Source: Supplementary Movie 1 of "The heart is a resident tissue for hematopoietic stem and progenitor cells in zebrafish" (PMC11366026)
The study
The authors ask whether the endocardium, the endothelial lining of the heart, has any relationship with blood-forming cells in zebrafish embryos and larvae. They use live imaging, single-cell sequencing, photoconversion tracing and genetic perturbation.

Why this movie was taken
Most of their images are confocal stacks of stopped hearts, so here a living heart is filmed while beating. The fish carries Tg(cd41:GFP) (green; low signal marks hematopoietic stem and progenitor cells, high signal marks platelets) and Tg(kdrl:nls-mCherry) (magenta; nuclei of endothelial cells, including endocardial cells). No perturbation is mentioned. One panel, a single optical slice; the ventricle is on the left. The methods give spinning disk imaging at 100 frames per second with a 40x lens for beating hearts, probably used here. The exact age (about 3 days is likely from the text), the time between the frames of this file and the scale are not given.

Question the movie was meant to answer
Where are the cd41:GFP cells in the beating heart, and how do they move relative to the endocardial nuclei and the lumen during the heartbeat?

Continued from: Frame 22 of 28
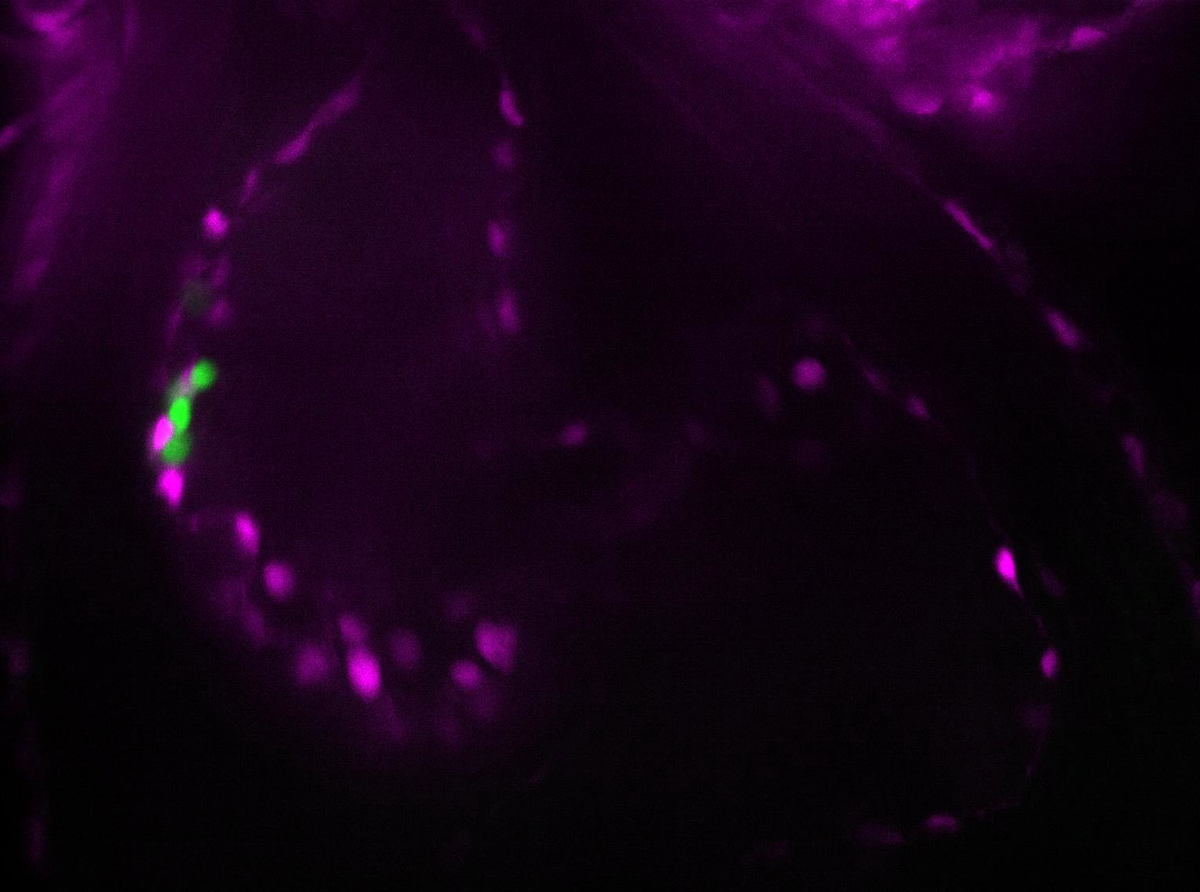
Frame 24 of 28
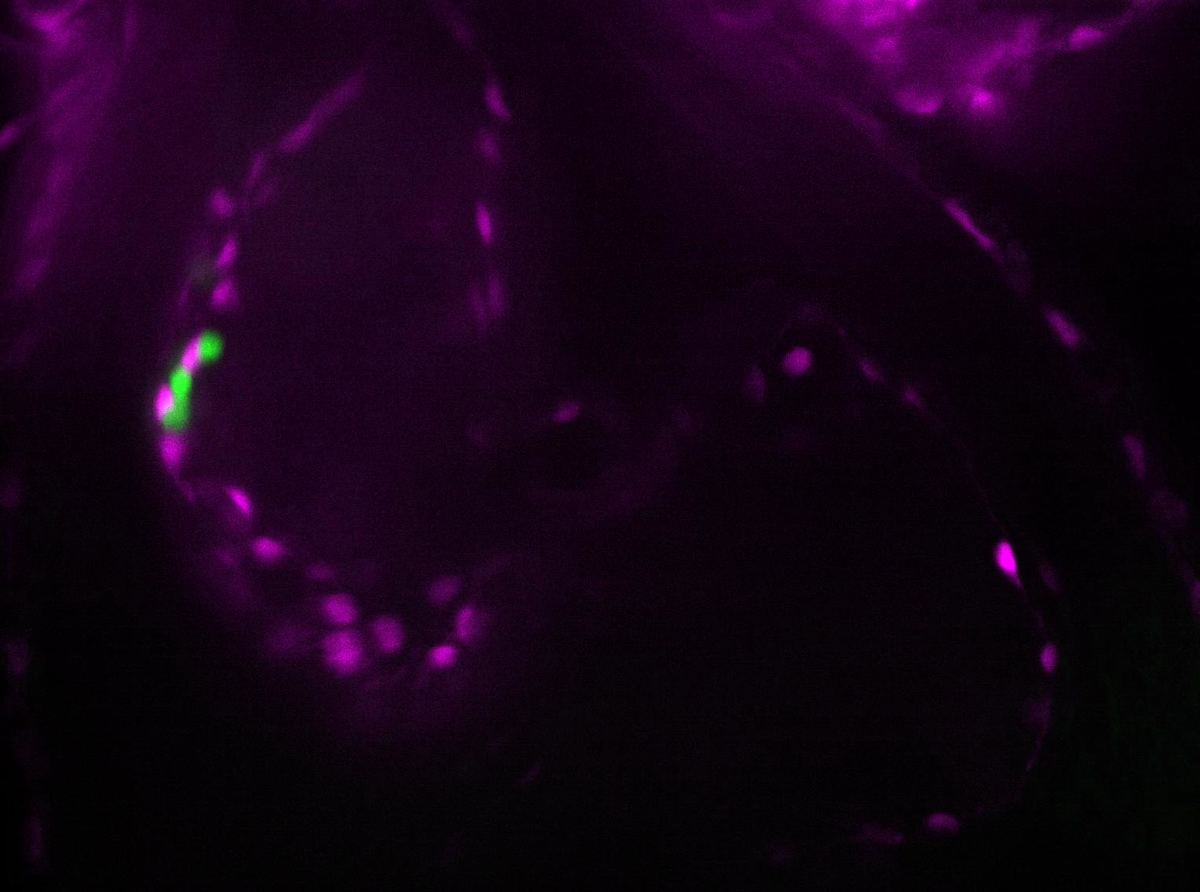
The ventricle is in late systole, and its motion changes from lifting to swinging, as in the previous beat. The apical endocardium first rises, then almost stops rising and shifts toward the outer wall, while the cd41:GFP-bearing wall keeps moving baseward and the inner wall moves inward. Repetition of this sequence favours a regular part of contraction, probably rotation or twist of the myocardium, over drift. The atrial roof barely lifts, so the ventricle's pull on it is probably ending.

The three bright cd41:GFP cells ride baseward with the wall and keep their order, so they remain anchored while blood is probably leaving. The dim nucleus just below the uppermost cell sharpens between that cell and the middle one as the faint cd41 signal there recedes. Both changes fit the wall carrying cells through the slice; because the GFP and nuclear images are not simultaneous, they do not decide between stacking and co-expression. The dim cell also moves with its neighbours, lying between two sharpening luminal nuclei and fainter outer endocardial signal, again consistent with a fold.

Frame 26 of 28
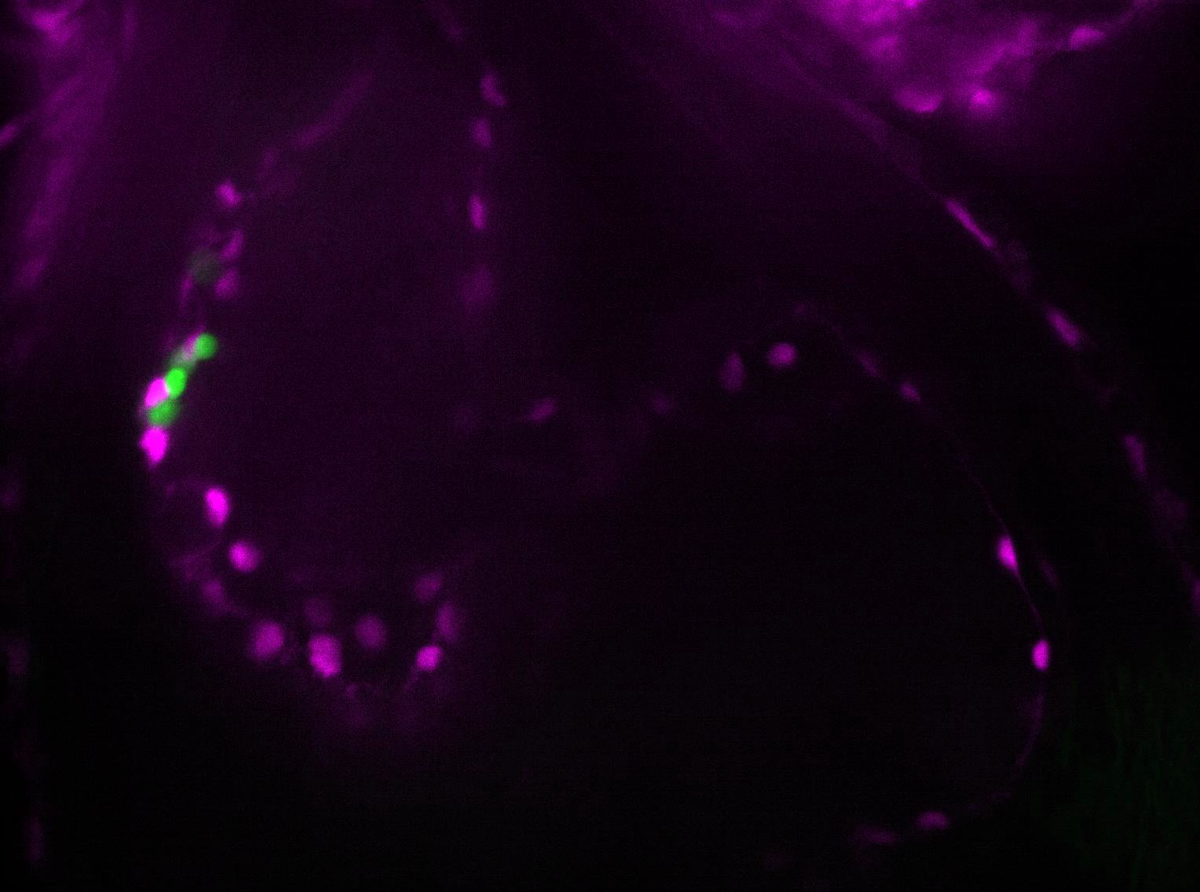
The ventricle completes its baseward swing and is probably turning from systole to early relaxation, as in the previous beat. The outer wall first moves baseward, then reverses outward and slightly apexward. The inner wall, atrioventricular junction and apical endocardium shift the same way, so the chamber swings back more than it widens. The atrial roof barely rises, with no clear new contraction.

Endocardial nuclei sharpen on the outer side of the dark pocket as fine processes outline it again. Its return at this phase fits lining around a trabecula, though the same tissue could simply be re-entering the slice.

The three bright cd41:GFP cells reverse as the wall does, keeping their order and nearly their spacing, good evidence for anchorage. Fainter cd41 signal returns between the upper two, as it did near this phase before, so a fourth, deeper cell is likely. The nucleus there fades at about the same time, but with the reporters out of step this does not separate different depths from co-expression. The dim cell again lies between inner and outer endocardial signal, repeating its fold-like position.

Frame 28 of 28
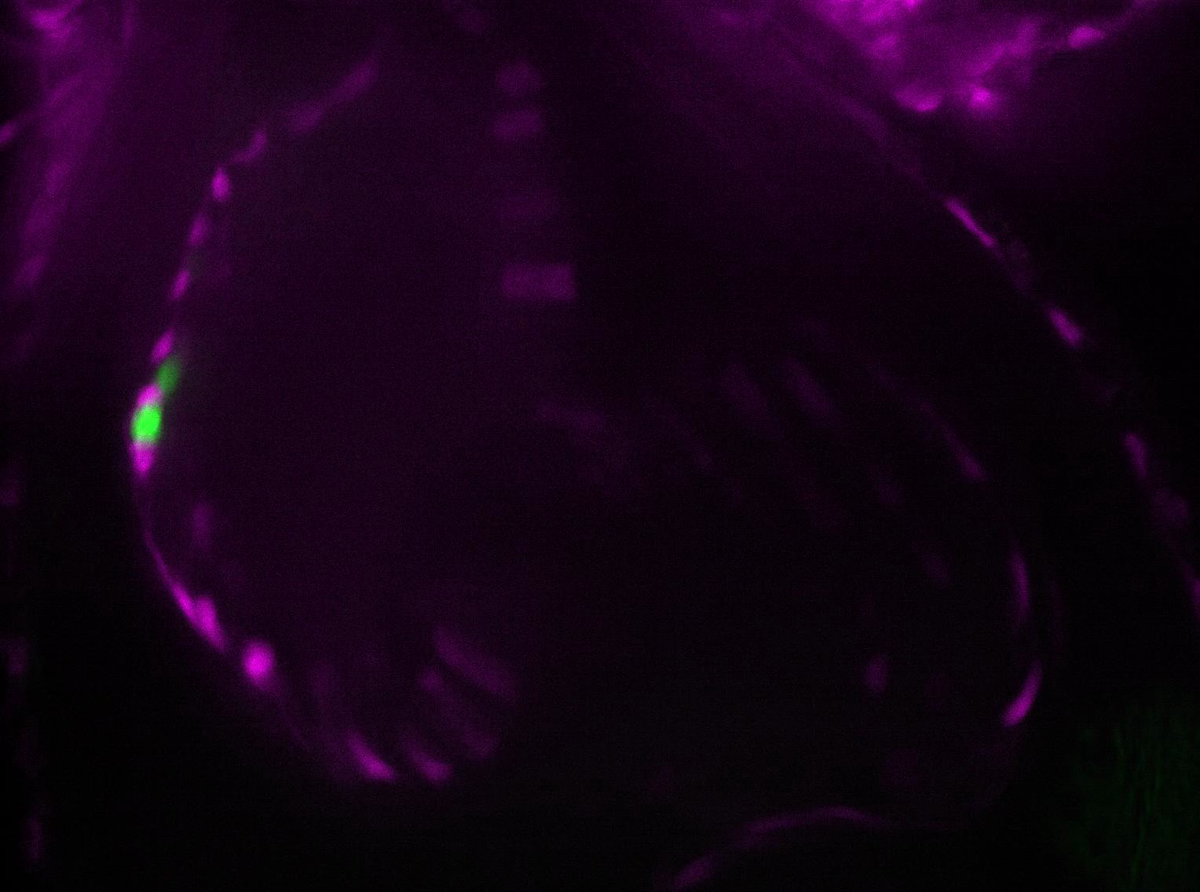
The atrium has probably begun a third contraction, rapidly filling the relaxed ventricle. After a quiet start, the inner wall, atrioventricular junction and apex swing outward while the atrial roof moves inward; their nuclei streak because they move during the exposure. The apical lining changes from a nearly complete ring around the dark pocket to one taut contour, with a faint luminal nucleus left. Filling therefore probably opens a fold, although a trabecula leaving the slice could add to this.

The cd41:GFP cluster stays on the outer wall during inflow. The endocardium is close to its layout in frames 4 and 16, but the third cell and the dim cell are already almost gone, and the bright lower cell lies further apexward. They fade earlier relative to the wall with each beat, so the GFP image has kept gaining on the nuclear one. The lower cell's place between two nuclei is therefore partly a matter of timing.

Over repeated beats, the cells run the same closed path along the wall in the same order, so they are most likely attached. Whether they sit on or within it, whether any co-expresses kdrl, and whether they are progenitors or platelets stay unresolved.

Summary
The atrium fills the ventricle, and the ventricle's muscle ejects blood toward the outflow; endocardium lines both chambers and moves with their walls. The movie opens near the turn from systole to relaxation (frames 1–3). Atrial contraction fills the ventricle from about frame 4, and the ventricle is fullest near frames 6–7. It then shortens until about frame 14 while the atrium refills, and turns toward relaxation near 15. The next cycle repeats this order: atrial contraction at 16–17, early systole at 19–20, late systole at 24, and the turn at 26. A third atrial contraction has probably begun by frame 28, so one beat of the endocardium spans about 12 frames. Only frame numbers are available; at the roughly 4 beats per second reported for larvae (PMC8771564), a frame would cover about 20 ms. The apex rises most in systole, while the lining near the outflow hardly moves. Apical endocardium gathers around a dark pocket during systole and smooths out during filling. A cluster of three, probably four, bright cd41:GFP cells and one much dimmer cell keep their places along the outer ventricular wall, with fading at recurring phases. Phase assignments rest on wall motion, since blood flow is not visible.

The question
The movie answers this partly. The visible cd41:GFP cells lie along the outer ventricular endocardium, mostly on its luminal side. They travel outward in filling (3–5, 15–17), baseward in ejection (9–13, 20–24) and reverse with the wall (13–15, 24–26), returning along the same path each beat instead of being swept away. Attachment is therefore well supported for the bright cells and likely for the dim one. Other work at 3 days describes single cells and groups of two or three in the spaces between trabeculae that move in synchrony with the wall and are not washed away (PMC9203006). No cd41:GFP cell is seen circulating, though a fast cell could be missed. The fine position of cells against nuclei is less certain, because the two reporters are not captured at the same instants. One slice cannot settle whether cells lie on or within the lining or express both reporters, nor does it show their origin or identity.

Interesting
1. The cd41:GFP pattern repeats about half a frame sooner per beat than the endocardial nuclei (about 11.3 against 11.9 frames). In matched frames 9 and 21, and 4, 16 and 28, the nuclei almost repeat while all GFP cells, including the dim one, move ahead together. One heart cannot beat at two rates, so the two reporters were probably recorded in separate passes and overlaid. Small shifts between cells and nuclei, and changing overlap, should not be read as rocking or co-expression. Confidence in the slip is high, in its cause moderate. Simultaneous two-camera recording would test it.

2. The dim cell lies beside endocardial signal on both sides in systole (15, 26), but looks more luminal during filling (16). It may sit in a recess sheltered from the main flow; simulations give low shear in such spaces (PMC9203006). Its GFP is several-fold weaker than its neighbours' even when it looks sharp. In adult kidney, weak signal marks progenitors and strong signal thrombocytes (PMC4742565), so the cells may differ in type, but depth also affects brightness. Confidence is low. Volumetric imaging with membrane markers and a second progenitor marker could show this.

3. Apical lining surrounds the dark pocket in systole (15, 26) and flattens in filling (16, 28). A trabecula or a reversible fold could produce this. Recurrence is clear, but the cause is uncertain. A myocardial reporter, and trabeculation block by Erbb2 inhibition, would separate them.

